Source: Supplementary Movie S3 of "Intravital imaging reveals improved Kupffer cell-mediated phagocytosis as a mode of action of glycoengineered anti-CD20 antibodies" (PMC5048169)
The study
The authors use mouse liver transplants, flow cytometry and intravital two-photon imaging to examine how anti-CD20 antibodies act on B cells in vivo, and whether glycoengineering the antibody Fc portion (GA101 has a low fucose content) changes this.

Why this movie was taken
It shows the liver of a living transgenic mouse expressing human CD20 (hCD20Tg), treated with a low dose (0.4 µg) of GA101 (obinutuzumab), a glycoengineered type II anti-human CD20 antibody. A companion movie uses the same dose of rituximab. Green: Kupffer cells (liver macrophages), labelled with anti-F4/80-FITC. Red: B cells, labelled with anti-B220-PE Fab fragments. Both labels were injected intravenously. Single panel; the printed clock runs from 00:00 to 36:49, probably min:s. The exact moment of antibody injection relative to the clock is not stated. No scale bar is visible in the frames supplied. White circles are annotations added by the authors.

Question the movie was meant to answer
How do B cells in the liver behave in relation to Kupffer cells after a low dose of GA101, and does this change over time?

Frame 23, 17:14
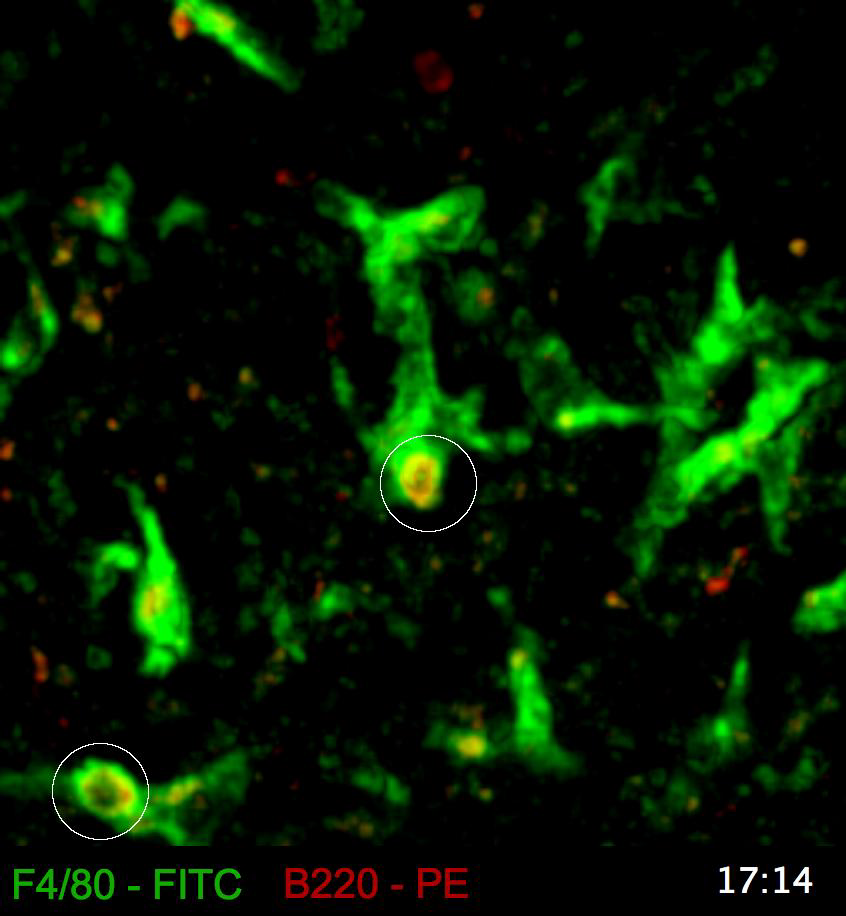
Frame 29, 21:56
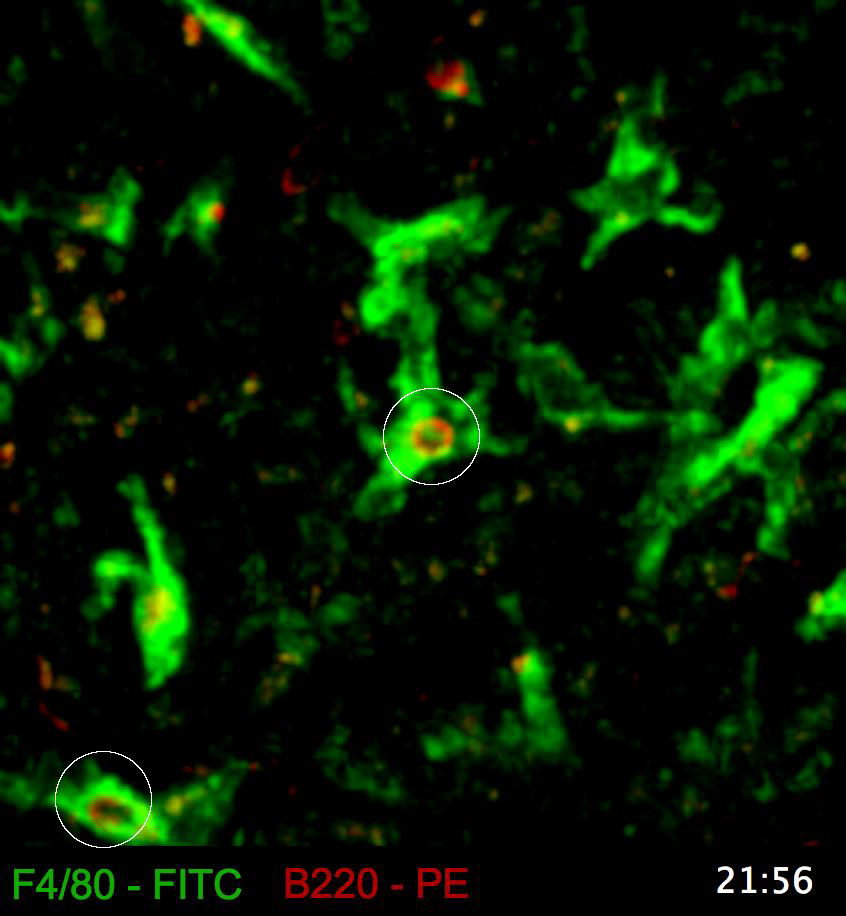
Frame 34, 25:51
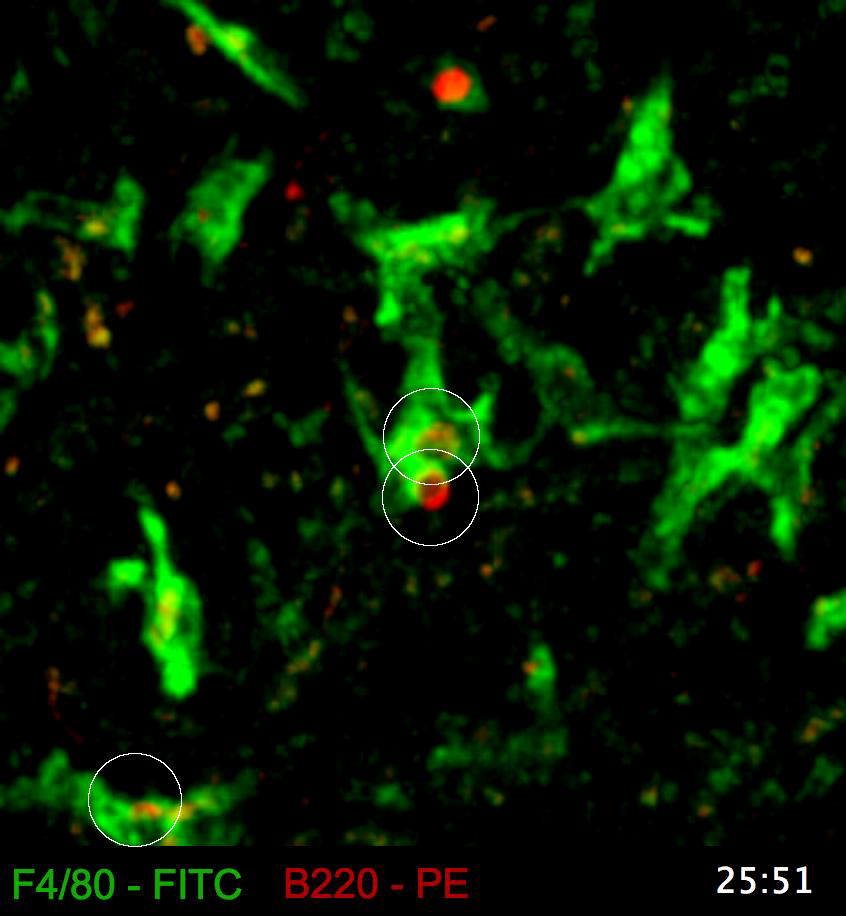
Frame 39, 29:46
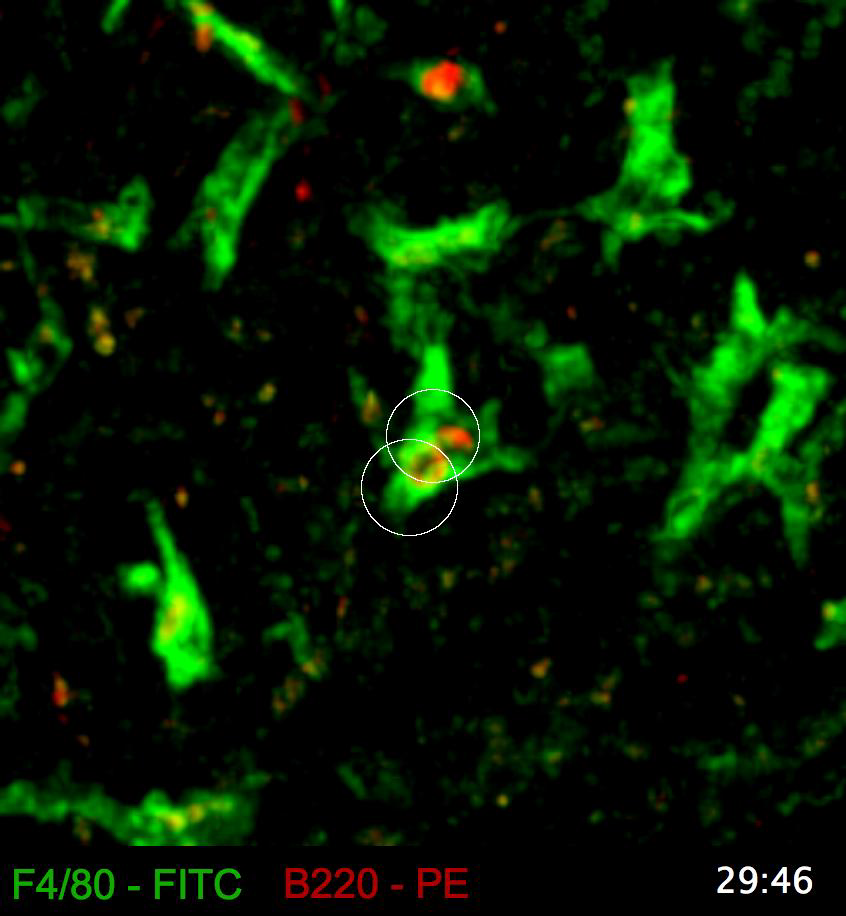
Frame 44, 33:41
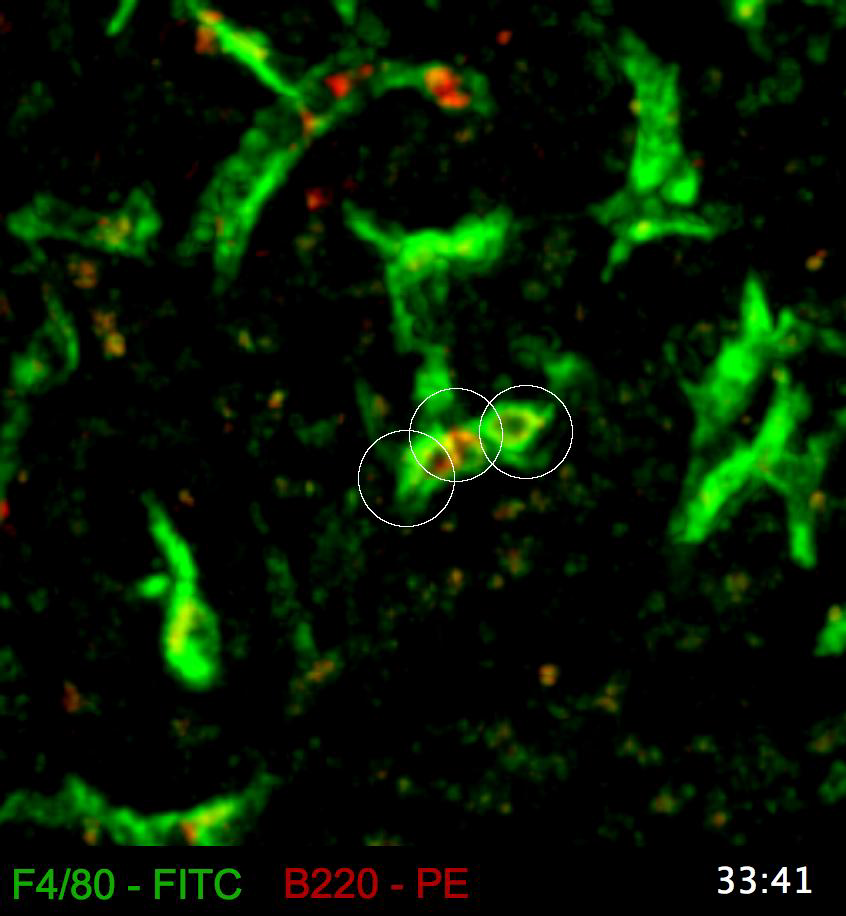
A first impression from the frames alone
The F4/80-FITC signal on the B cell rim is strong at enclosure, then falls relative to B220-PE: possible phagosome acidification or F4/80 sorting. Seen: the first B cell's rim carries both labels at 17:14-19:35, then mostly B220 by 20:22-22:43, while the macrophage around it keeps bright F4/80. The third repeats this: both labels at 33:41-34:28, B220-dominated by 36:49. The second does so more weakly: both labels at 26:38-28:59, more B220 at 29:46, but mixed again by 31:20-32:07. The lag is about three minutes each time. Known: fluorescein dims at acid pH, PE is much less sensitive, and phagosomes can acidify within minutes. Inference: FITC on F4/80 facing the sealed lumen would dim while FITC on the outer surface stays bright, so the dye pair may act as an unplanned pH reporter. F4/80 recycling off the phagosome would look similar. The notes treat rim changes only as focus or digestion. The second B cell's partial reversal and the slow focal drift are the main weaknesses.

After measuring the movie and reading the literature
Macrophage label fades around freshly swallowed B cells
In four of four B cells swallowed in one movie, the macrophage's green label weakened on the B cell's rim within about five minutes, but it fell lastingly relative to the red label in only two of them and in none of three cells of a second movie, so the movie does not show that the compartment turns acid.

When a Kupffer cell takes a B cell under low-dose GA101, the red B220 ring turns yellow within one frame (47 s) in three cells, and over about three minutes in a fourth. It stays yellow for roughly two minutes and then looks orange inside a green shell. The first reader saw this in three cells of one macrophage and proposed that luminal fluorescein dims with acid, or that F4/80 leaves the phagosome.

The tests that matter most went against that reading or cannot be run. Relative to PE, green falls lastingly in only two of four cells; the pooled ratio has no slope (p=0.59). In the first cell it dips and recovers, and in the fourth it does not change, because the red rim fades too. A lasting acid compartment should not give the ratio back. In Movie S1, with the same dye pair, none of three cells shows the early fall; the best-followed stays yellow for about nine minutes. S2 and S4 cannot test it. No file offers z-stacks, a pH-insensitive F4/80 dye or a proton-pump block.

What is seen is narrower. Green on the B cell rim falls in four of four cells, in two macrophages of one movie. Relative to the surrounding shell it goes from 0.82-0.88 in the first 2.4 minutes to 0.61-0.73 at 3-5.5 minutes, with no dependence on a crude focus proxy. Singly, the trend is significant in three; the fourth rises, falls and rebounds. A second segmentation agrees on the fall but shows partial rebounds in three cells. The green peak moves clearly outward in two of four cells.

Three flaws weaken this. The shell is clipped in many frames. The first cell is en face while yellow and equatorial only later. The third cell jumps about 30 px at frames 45-46 beside the first, so its later identity is inferred.

I favour a plain account, itself untested: a tight F4/80-rich cup lies within optical blur of the B cell, then the enclosed cell moves inward and the outer membrane separates from it. Loss of luminal F4/80 signal, by acid or sorting, keeps about a quarter of belief, since equatorial frames alone show the fall in cells 2-4.

The paper shows only the just-enclosed yellow state (Fig 4C) and reports no later rim change. The nearest paper opened, PMC2699028, times acidification by FITC dimming in cultured cells; related work covers Dictyostelium and membrane-marker recycling. What remains new is a description in four cells, not a mechanism.

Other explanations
Tests that would decide between rivals 1 and 2 (pH-insensitive F4/80 dye, V-ATPase block, z-stacks, fixed tissue) cannot be run on these files.
1. Acid quenching of luminal FITC (about 12%). For: timing is plausible (3-4 min in epithelial cells, 5-30 min in earlier studies, PMC2699028; 5-6 min in Dictyostelium, PMC2796722); nearby macrophage stays bright; green/red falls in cells 2 and 3. Against: no lasting green/red fall in cells 1 and 4; PE fades too; 0 of 3 cells in S1 with the same dyes.
2. F4/80 or its antibody leaves the phagosome membrane (about 13%). Same pixels for and against; loss of a plasma-membrane marker was studied in PMC3485219.
3. Focus, display clipping and overlapping neighbours as the whole cause (about 25%). For: z handling not stated, clipping, cell 1 lacking early equatorial views, cell 3's identity jump, rebounds in cells 1 and 4. Against: same direction in 4 of 4 cells in two macrophages; no dependence on a (crude) focus proxy; lateral steps mostly under 4 px.
4. Bleaching or bleed-through: unlikely.

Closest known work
Nearest: PMC2699028 (opened, passages). FITC dimming on internalised beads times acidification at 3-4 min, with a pH-independent dye for entry. Same dye principle; there the dye is on the particle, in cultured epithelial cells. 
PMC2796722 (opened, passages): FITC-yeast in Dictyostelium; cites acidification about 5-6 min after uptake. Different organism and dye placement. 
PMC3485219 (opened, passages): recycling of a plasma-membrane marker (YFP-GL-GPI) and Lysotracker acidification with IgG particles in smooth muscle cells. Same idea as F4/80 sorting; different cell and marker. 
PMC5048169 (source, opened): same movie, no such measurement. 
Left as new: only the descriptive fall of F4/80-FITC on the rim of four engulfed B cells in living liver. Searches listed no report of this for F4/80 or Kupffer phagosomes; not exhaustive.

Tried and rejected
FITC/PE ratio as readout: no pooled trend. Focus proxy: no effect on rim/shell. Equatorial frames only: fall persists in cells 2-4, cell 1 uninformative. Bleaching and bleed-through: checks. Second segmentation by hottest red pixels: green/shell falls in 4 of 4 but partly rebounds in cells 1 (0.60 to 0.79), 2 (0.69 to 0.84) and 4 (0.55 to 0.69); green/red falls in cells 2 and 3, dips then partly recovers in cell 1, and has no trend in cell 4. Pooled peak-separation slope: set aside as contaminated by bad fits. Repeat in S1: none. The first reader's 'mostly B220' for cell 1 does not last: its ring green/red is 1.1-1.5 in frames 31-33. Cell 2's partial reversal, noted by the first reader, is confirmed.

